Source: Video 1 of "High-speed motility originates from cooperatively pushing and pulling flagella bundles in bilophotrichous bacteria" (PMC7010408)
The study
The authors film and track the magnetotactic bacterium Magnetococcus marinus MC-1, a roughly spherical cell about 1.3 µm across with two sheathed flagella bundles on one hemisphere, and use hydrodynamic simulations to study how it swims and changes direction.

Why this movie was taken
It is the attempt to image the cell body and flagella bundles directly during free swimming. One untreated cell is shown in a single panel, in artificial sea water in a 10 µm deep chamber, with focus at mid-depth away from the surfaces. Imaging is high-intensity dark-field with a 60x objective at 1424 fps (about 0.7 ms per camera frame); there is no fluorescent label, and brightness is scattered light. The blue line is the tracked path of the cell. The Earth's and other external magnetic fields were not cancelled on this setup. No clock or scale bar is seen in the first and last frames; some movie frames are repeats.

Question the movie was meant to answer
How does the cell body move, and what can be seen of the flagella bundles and their positions relative to the cell and its swimming direction?

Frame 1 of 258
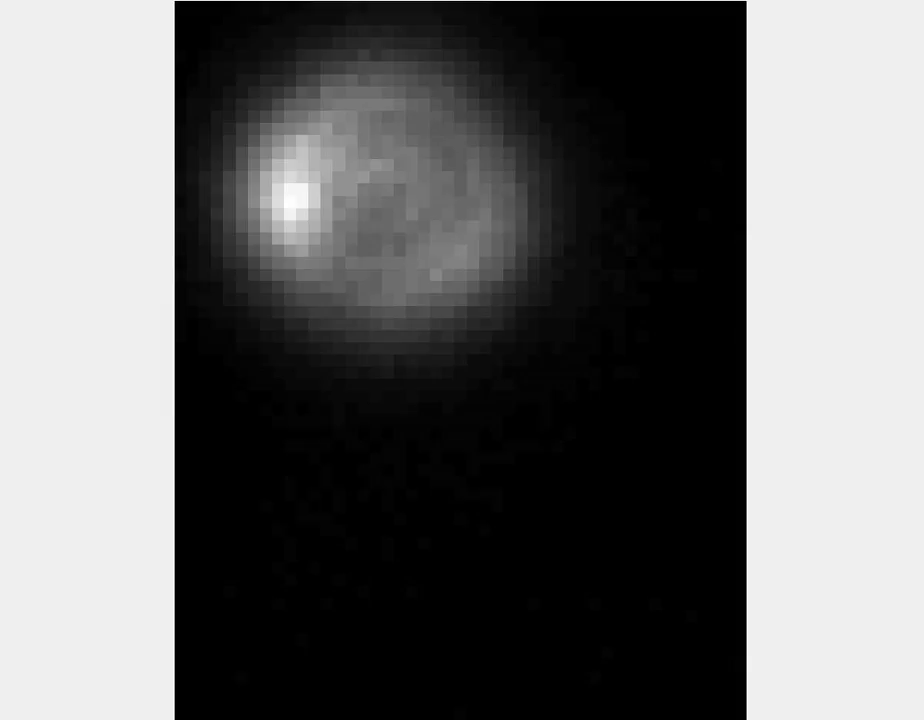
A single *Magnetococcus marinus* MC-1 cell is swimming free of the chamber surfaces. It is a rigid, nearly spherical body with two sheathed flagella bundles rooted on one hemisphere. From other work, each bundle holds several flagella turned by rotary motors in the envelope, and a chain of magnetite magnetosomes gives the cell a magnetic moment that fields can orient. At this scale viscosity dominates, so thrust and torque from the bundles must be balanced at every instant by drag and counter-rotation of the body. MC-1 averages about 200 µm/s in water, with peaks near 300 µm/s (PMC6190448), and so crosses its own diameter in roughly 7 ms, hence the camera rate; its relative MO-1 follows helical paths (PMC7175107). The open question is whether both bundles push, both pull, or one leads while the other trails.

In this frame the body scatters as a rounded, faintly mottled disc with one intense spot at its margin. That spot may be a bundle or its base seen partly end-on, or a dense inclusion or the magnetosomes; if it is fixed to the cell, its later movement should report body rotation. No separate bundle stands out beyond the body, which does not mean the bundles are idle, since they scatter weakly and turn fast. Without a track yet, swimming direction and front and rear are undetermined.

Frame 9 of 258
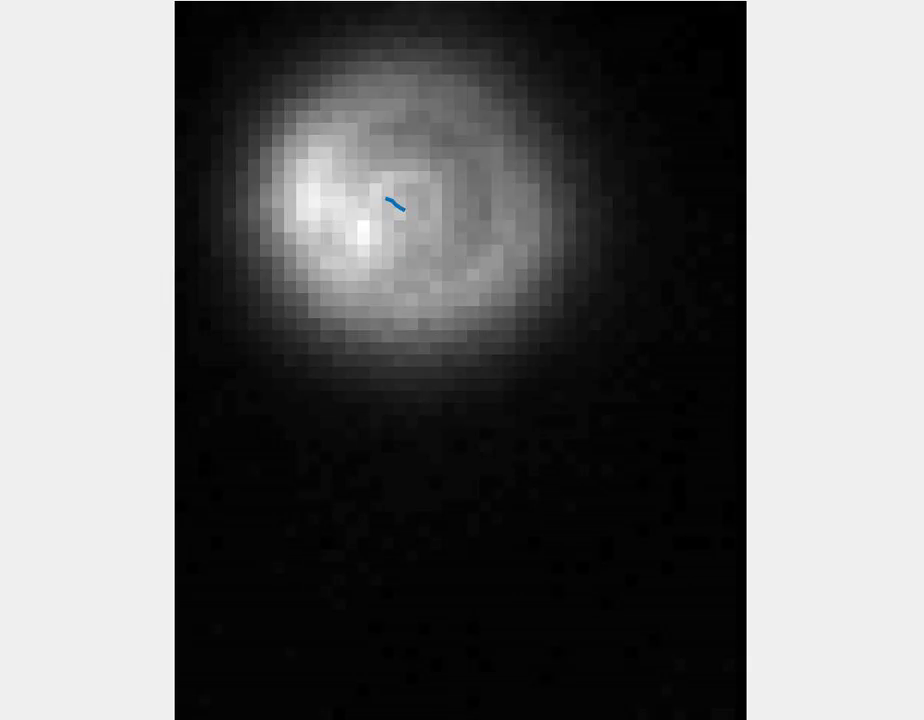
The cell swims away from its bright side and is probably turning as it goes. Each camera picture is held for two or three movie frames, so if the distinct pictures are consecutive, only about 2.8 ms has passed. The body moves less than a tenth of the disc's apparent diameter, but the faint concentric rings suggest that defocus enlarges the disc. Scaled to a body 1.3 µm wide, the advance is about 0.2–0.3 µm, or very roughly 70–100 µm/s in projection: active swimming, not a pause.

The bright scatterer moves relative to the body: from a compact spot at the margin it stretches inward and resolves into two lobes, one still near the edge and one closer to the centre. Counter-rotation of the body against its flagellar motors could carry a surface or internal structure across the face like this. A bundle sweeping over the body, or two bundle bases coming into view, would also fit. The body seems to brighten only because each picture is scaled to its own brightest point. The scatterer trails for now, but this short a track cannot establish the swimming axis or which bundle pushes.

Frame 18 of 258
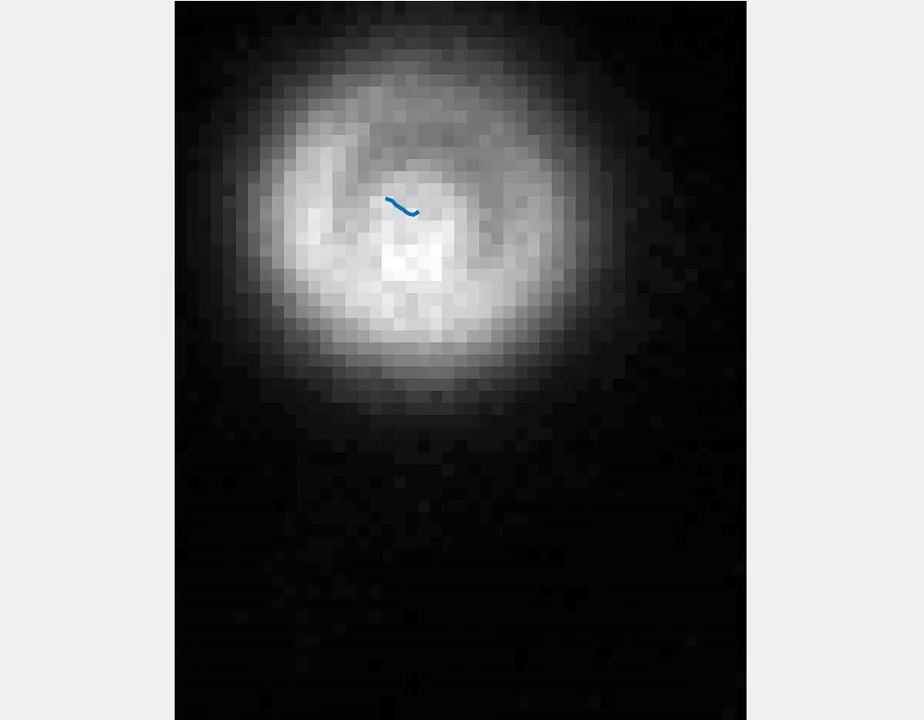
The cell body is probably rotating as it swims, and its path now starts to curve in the same sense. The inner lobe of the scatterer moves step by step from the trailing side of the face to a place below the cell centre, roughly 50–70° counterclockwise as viewed, in about 2.8 ms. Over the last few frames the track hooks the same way, leaving the lobe on the outer side of the bend. An off-axis thrust carried around by a rotating body would produce this coupling and is expected for a helical path, but one bend does not establish a helix.

The pattern does not turn as one rigid piece, because a fainter arc stays at the original margin. The two lobes may be separate structures, such as the bundles or their bases, or the arc may be a defocus ring. The scatterer no longer simply trails, so its earlier rear position does not identify a pushing bundle.

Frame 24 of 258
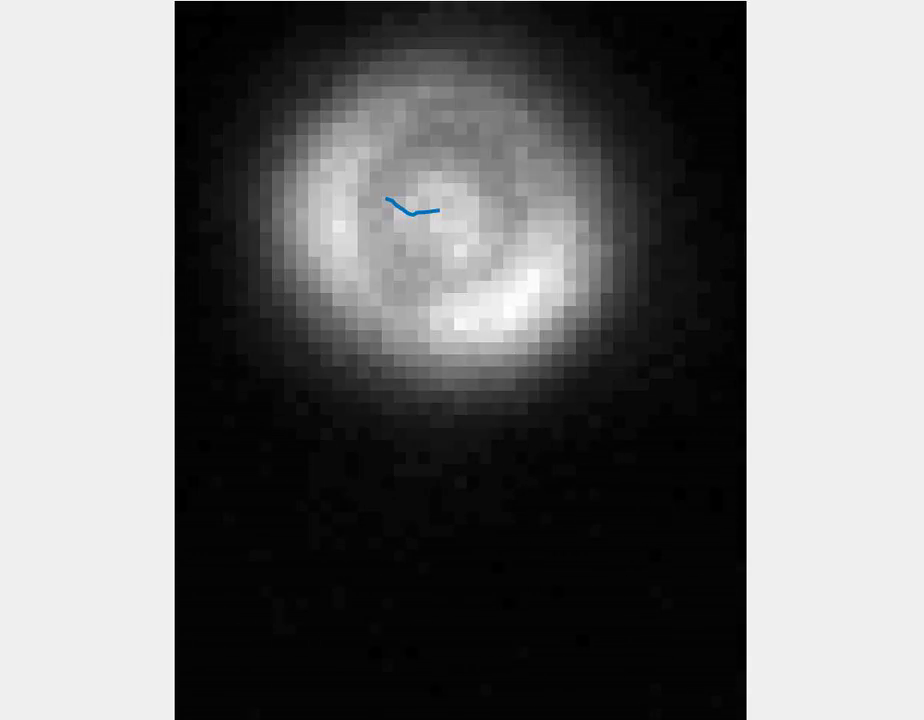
The cell body is probably still rotating, carrying the bright scatterer across the face turned toward us. Within about 2 ms, the strongest lobe leaves its place just below the cell centre, splits briefly, then merges into an arc along the lower margin on the leading side. Since it began on the trailing side and crossed the face, a rotation axis tilted away from the line of sight fits better than a turn purely in the image plane. The whole crossing from the trailing to the leading margin has taken only about 6–7 ms.

The cell's path does not keep curving with it: after a bend of roughly 35–40° it runs nearly straight, so the coupling of turn and path I suggested is weaker. The whole outline advances too, so this is not just a brightness shift.

A dimmer arc persists at the trailing margin, and a faint patch stays near the centre. Scatterers now sit both ahead and behind, as one leading and one trailing bundle might, but neither extends as a filament, and defocus rings or internal granules remain possible.

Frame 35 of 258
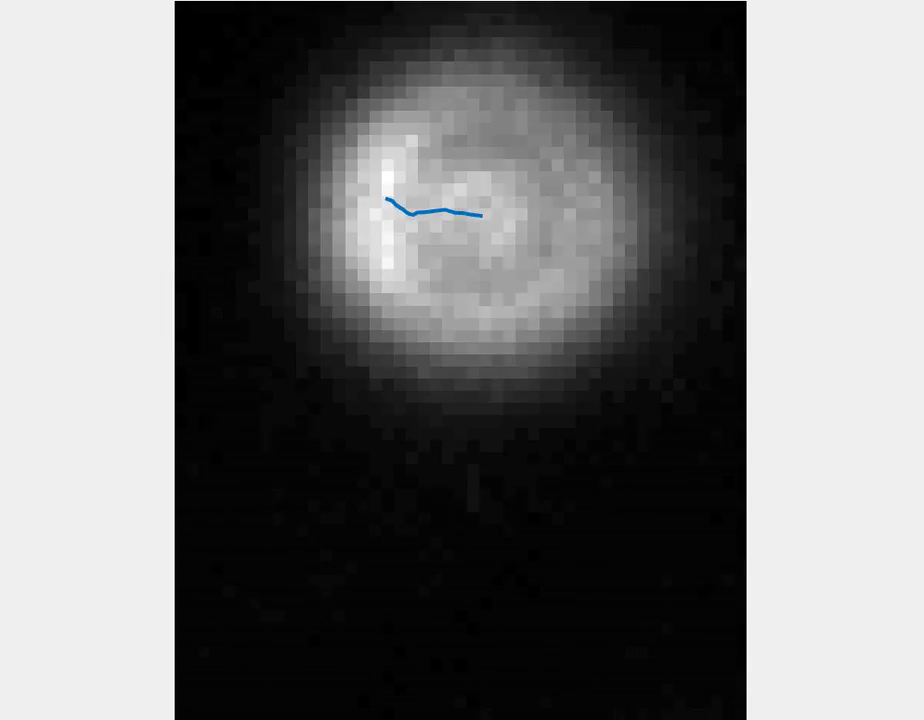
The cell probably keeps rotating as it advances, so the scatterer facing us on the leading side turns away while another on the trailing side comes into stronger view. In about 3.5 ms, the leading arc slides a little further around the margin in its earlier counterclockwise sense, dims, and is lost. The trailing arc strengthens relative to the rest as the leading one fades, then remains dominant. This handover makes a simple symmetric defocus ring a weaker explanation for the trailing arc than I allowed earlier.

Strong scattering is again on the trailing margin, as at the start. If this is a completed body turn, its period would be about 11 ms, but two structures alternating in visibility would look similar.

The cell travels steadily, with only a slight bend near the handover, so its direction does not follow the bright lobe. A bundle trailing behind the body is possible, but neither a filament nor its motion is resolved.

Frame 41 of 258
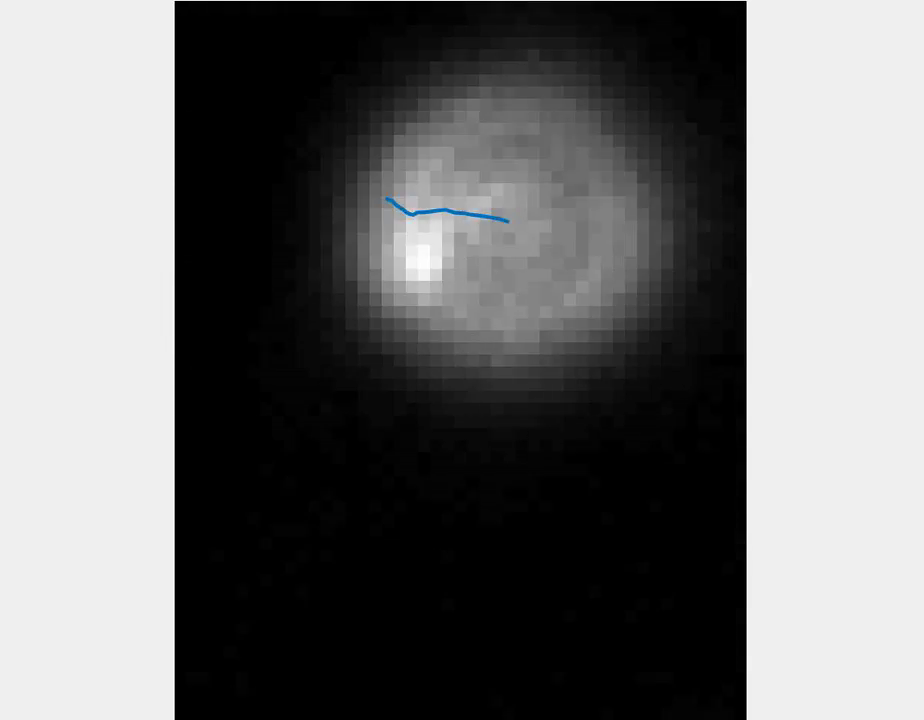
The cell probably begins another sweep of its rotation, because the scatterer on the trailing side starts to move in the same counterclockwise sense as in the first pass. Over about 2 ms, the strongest part of the trailing arc shifts down along the margin. Then, within a single camera interval of about 0.7 ms, the arc collapses into one compact, intense spot slightly inside the edge. This repeated direction supports a returning structure over two that merely alternate in visibility, but a full turn is not yet established.

So abrupt a change suggests that an elongated scatterer, perhaps a bundle or the magnetosome chain, has turned to a different angle to the light or that its depth has changed. The rest of the body looks dimmer, but that cannot be read as biology because each picture is scaled to its brightest point.

The cell keeps advancing on a nearly straight path, so this reorientation has no clear immediate effect on its course. The spot still lies behind the cell centre, but no filament extends beyond the body.

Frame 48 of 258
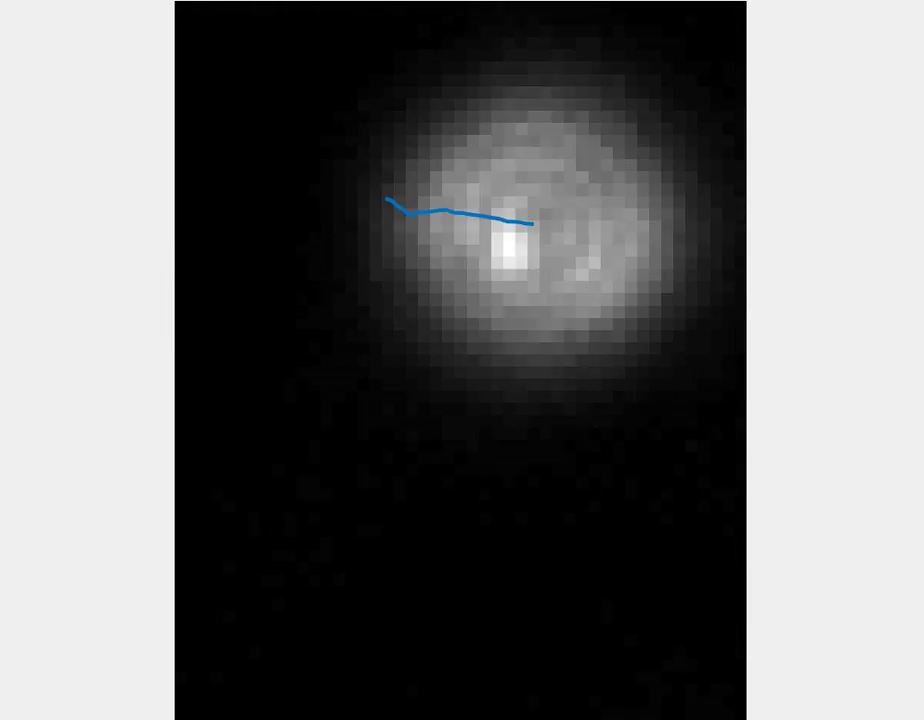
The cell's rotation is probably bringing the compact scatterer across its face again. In about 2 ms, the spot moves from the trailing margin to just short of the cell centre, first dipping along its earlier counterclockwise sense and then heading mainly inward. It covers more than twice the distance the body advances, so it is not simply carried along by swimming. This resembles the first lobe's departure from the same margin about 12–13 ms earlier, which strengthens the case for a returning structure and a body turn of that length, or roughly 80 turns per second.

The spot stays compact as it crosses, as a dense inclusion or a bundle base seen end-on might; whether it lies on the near or far side is unknown. Weaker patches now appear on both its trailing and leading sides and may be other structures turning into view or diffraction detail. The path stays nearly straight during the sweep, and no filament reaches beyond the body, so which bundle pushes remains open.

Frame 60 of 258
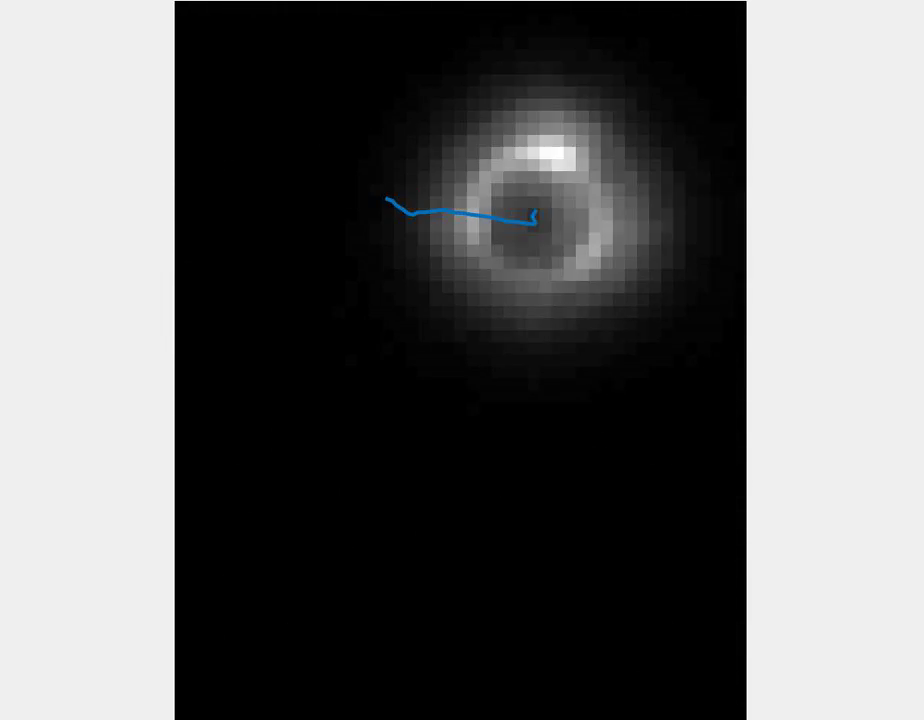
The cell probably swims mainly along the optical axis now, while its projected course turns sharply. In about 4 ms, sideways progress almost stops, then the track bends by roughly a right angle toward the upper side. Meanwhile the broad mottled disc contracts to a smaller, dark-centred ring, as expected if the body moves closer to focus. The broad disc was therefore probably enlarged by defocus, as I suspected.

The compact scatterer fades near the centre; a patch then appears just beyond it, brightens, and moves out to the upper margin, where its motion slows. The steps from picture to picture are small and continuous, so this is probably one structure carried right across the face, from the trailing margin to a margin roughly opposite the one reached in the first pass. The rotation axis has probably tilted between the two passes, even though they began about 12–13 ms apart at the same place.

The bright spot now lies toward the new heading, though it may bias so small a track displacement. It could be a leading bundle's base or an internal body; no filament is resolved.

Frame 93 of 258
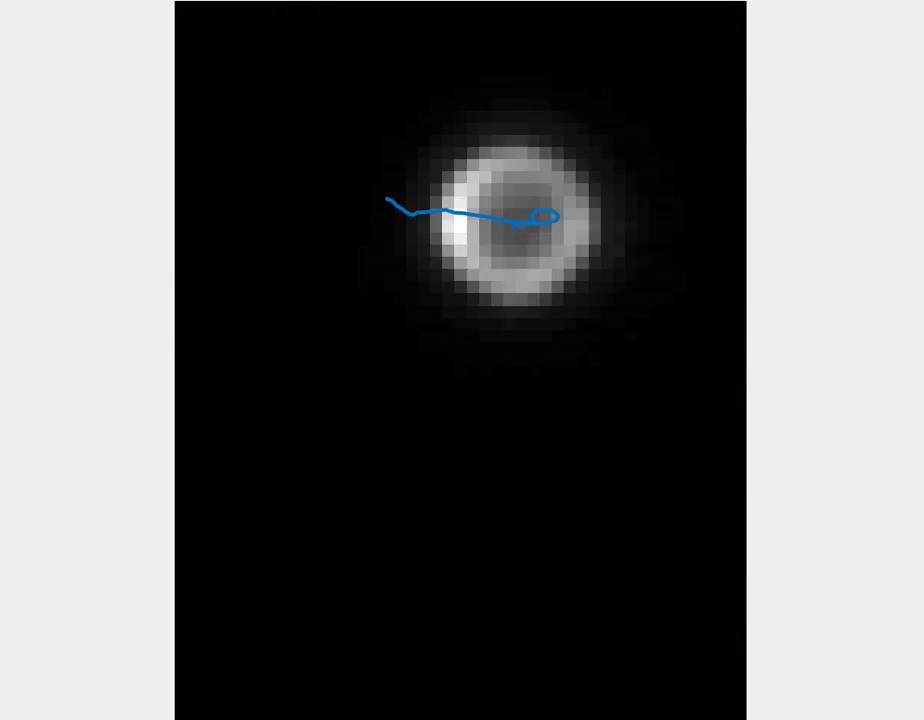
The cell makes a tight turn and heads back, probably as its rotating body carries an off-axis thrust around. Within about 10.5 ms, the projected path closes a small clockwise loop, then runs back along its earlier course. The whole outline follows this reversal, so a bright spot biasing the track cannot explain it. A helix seen nearly end-on would give such a loop, but so would one abrupt reorientation.

The body sharpens into a thin ring that keeps nearly the same size through the second half, so its depth probably changes little then; swimming along the optical axis was at most a short phase.

The scatterer at the upper margin is lost, and a small knob briefly projects beyond the lower margin. It becomes a bright patch on the rim there, and a fainter patch then appears just inside the rim and spreads over the face. A bundle or its base coming over the edge onto the visible face would fit, about 9–10 ms after the previous pass began. Later the leading rim is brightest, but both flanks keep a highlight where they had one before, so the light probably places these highlights, and pushing or pulling remains unresolved.

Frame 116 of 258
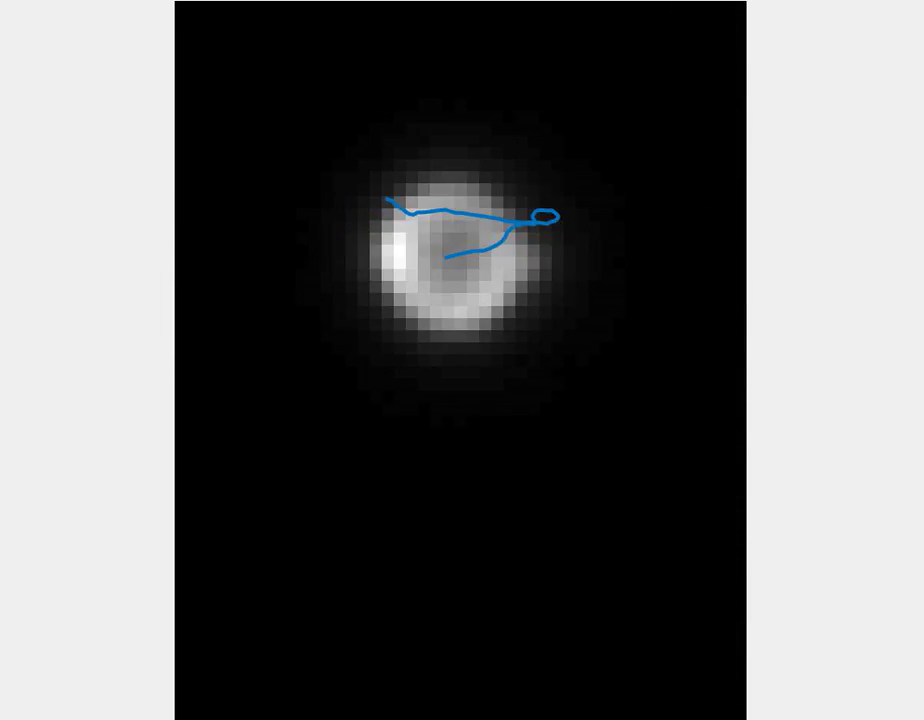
The cell swings its course aside and then back, as a helical path seen from the side would look, though one S-shaped bend does not prove it. Within about 8 ms, the projected path turns counterclockwise from its earlier heading, runs obliquely downward, then bends clockwise close to the original heading. It shifts sideways onto a new line, and the cell advances a little under half its apparent diameter. An off-axis thrust carried around by the rotating body could cause this.

The strongest rim signal stays on the same flank through both bends, so it neither follows the heading nor circles the cell. Uneven dark-field illumination explains this better than an attached structure.

A weaker patch on the opposite lower rim brightens, then fades. The upper trailing rim then dims into a gap. Beside it a small bulge emerges beyond the margin and slides about 40° clockwise in the last 3 ms. This may be a bundle or its base turning into profile behind the cell, but no filament is resolved.

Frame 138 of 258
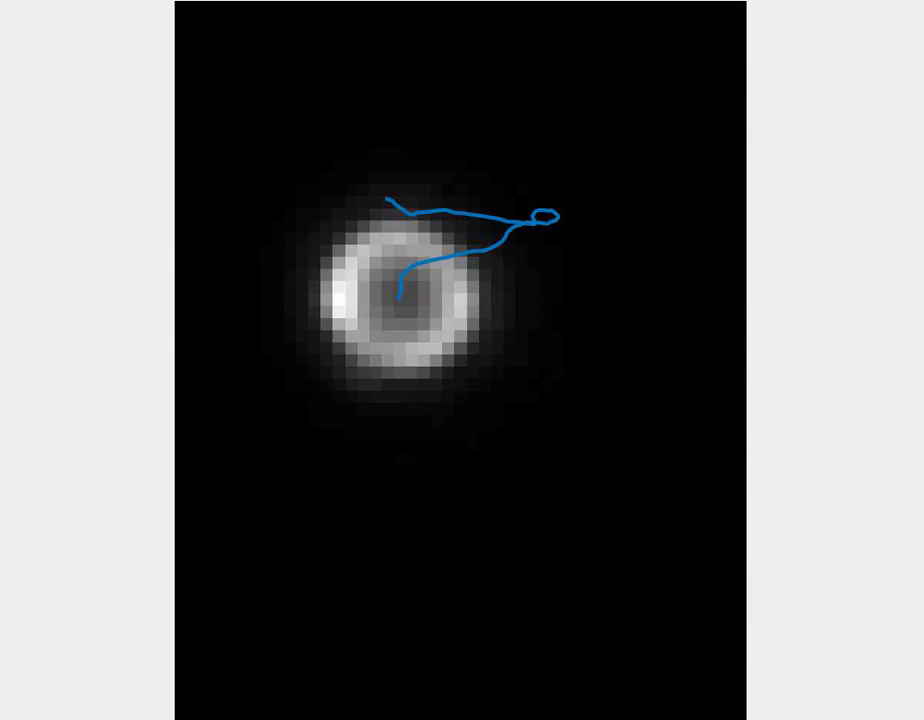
The cell's body is probably rotating clockwise as viewed, carrying a protruding flagella bundle or its base around the margin. The small bulge seen earlier on the trailing side keeps moving: within about 7 ms it slides along the lower rim, passes the lowest point and fades just beyond it, roughly a third of a turn. This is the clearest continuous motion so far, and the structure travels along the margin instead of crossing the face, so the rotation axis must now lie closer to the line of sight, although a bundle swinging relative to the body would look similar. The rate is slower than in the earlier crossings, at about 22 ms for a full turn if steady. The opposite flank stays brightest throughout, as uneven illumination would leave it.

As the bulge nears the lowest point, the cell turns counterclockwise by about 70–80° and heads down. The bulge therefore passes from the trailing to the leading side, so its bundle need not stay behind the cell. This second sidestep resembles the previous one, as a helical path would, but pushing and pulling remain unresolved. The dark centre deepens, so the body may also be changing depth.

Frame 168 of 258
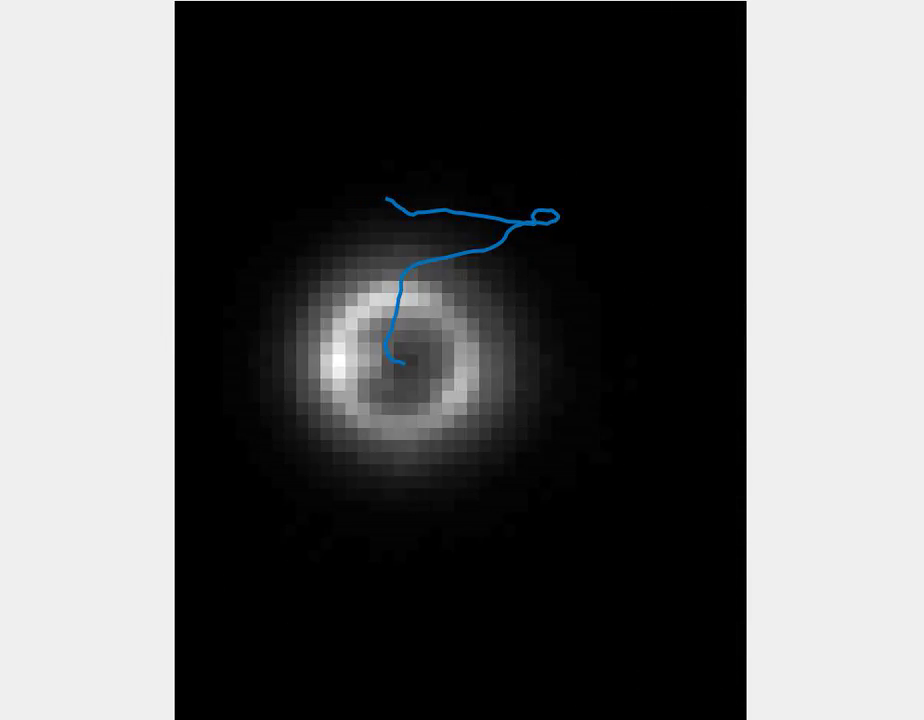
The cell turns sharply again, probably as rotation carries its off-axis thrust to a new side. It first swims nearly straight down, drifting toward its left flank on screen. Then, over only about 4 ms, its course swings counterclockwise through about 100°. The whole outline follows, so a shifting bright spot cannot be the only cause.

Just before and as the turn begins, a distinct knob projects from the upper left margin. It is probably the same bulge seen at the lower margin about 7 ms earlier: it was too faint to follow for much of the interval, but it reappears where a steady clockwise sweep would have carried it. The knob then gives way to an intense spot slightly lower on the same rim, a short counterclockwise step. The sweep may be ending as the body's rotation axis tilts over, just as the course turns. The spot lies behind the new heading, as a pushing bundle or its base might, but no filament is resolved.

The two flanks keep their rim highlights at the same places while their balance switches and returns, so illumination sets the positions but not the whole change. A broad halo develops and the outline swells during the turn, most simply because the body moves away from focus.

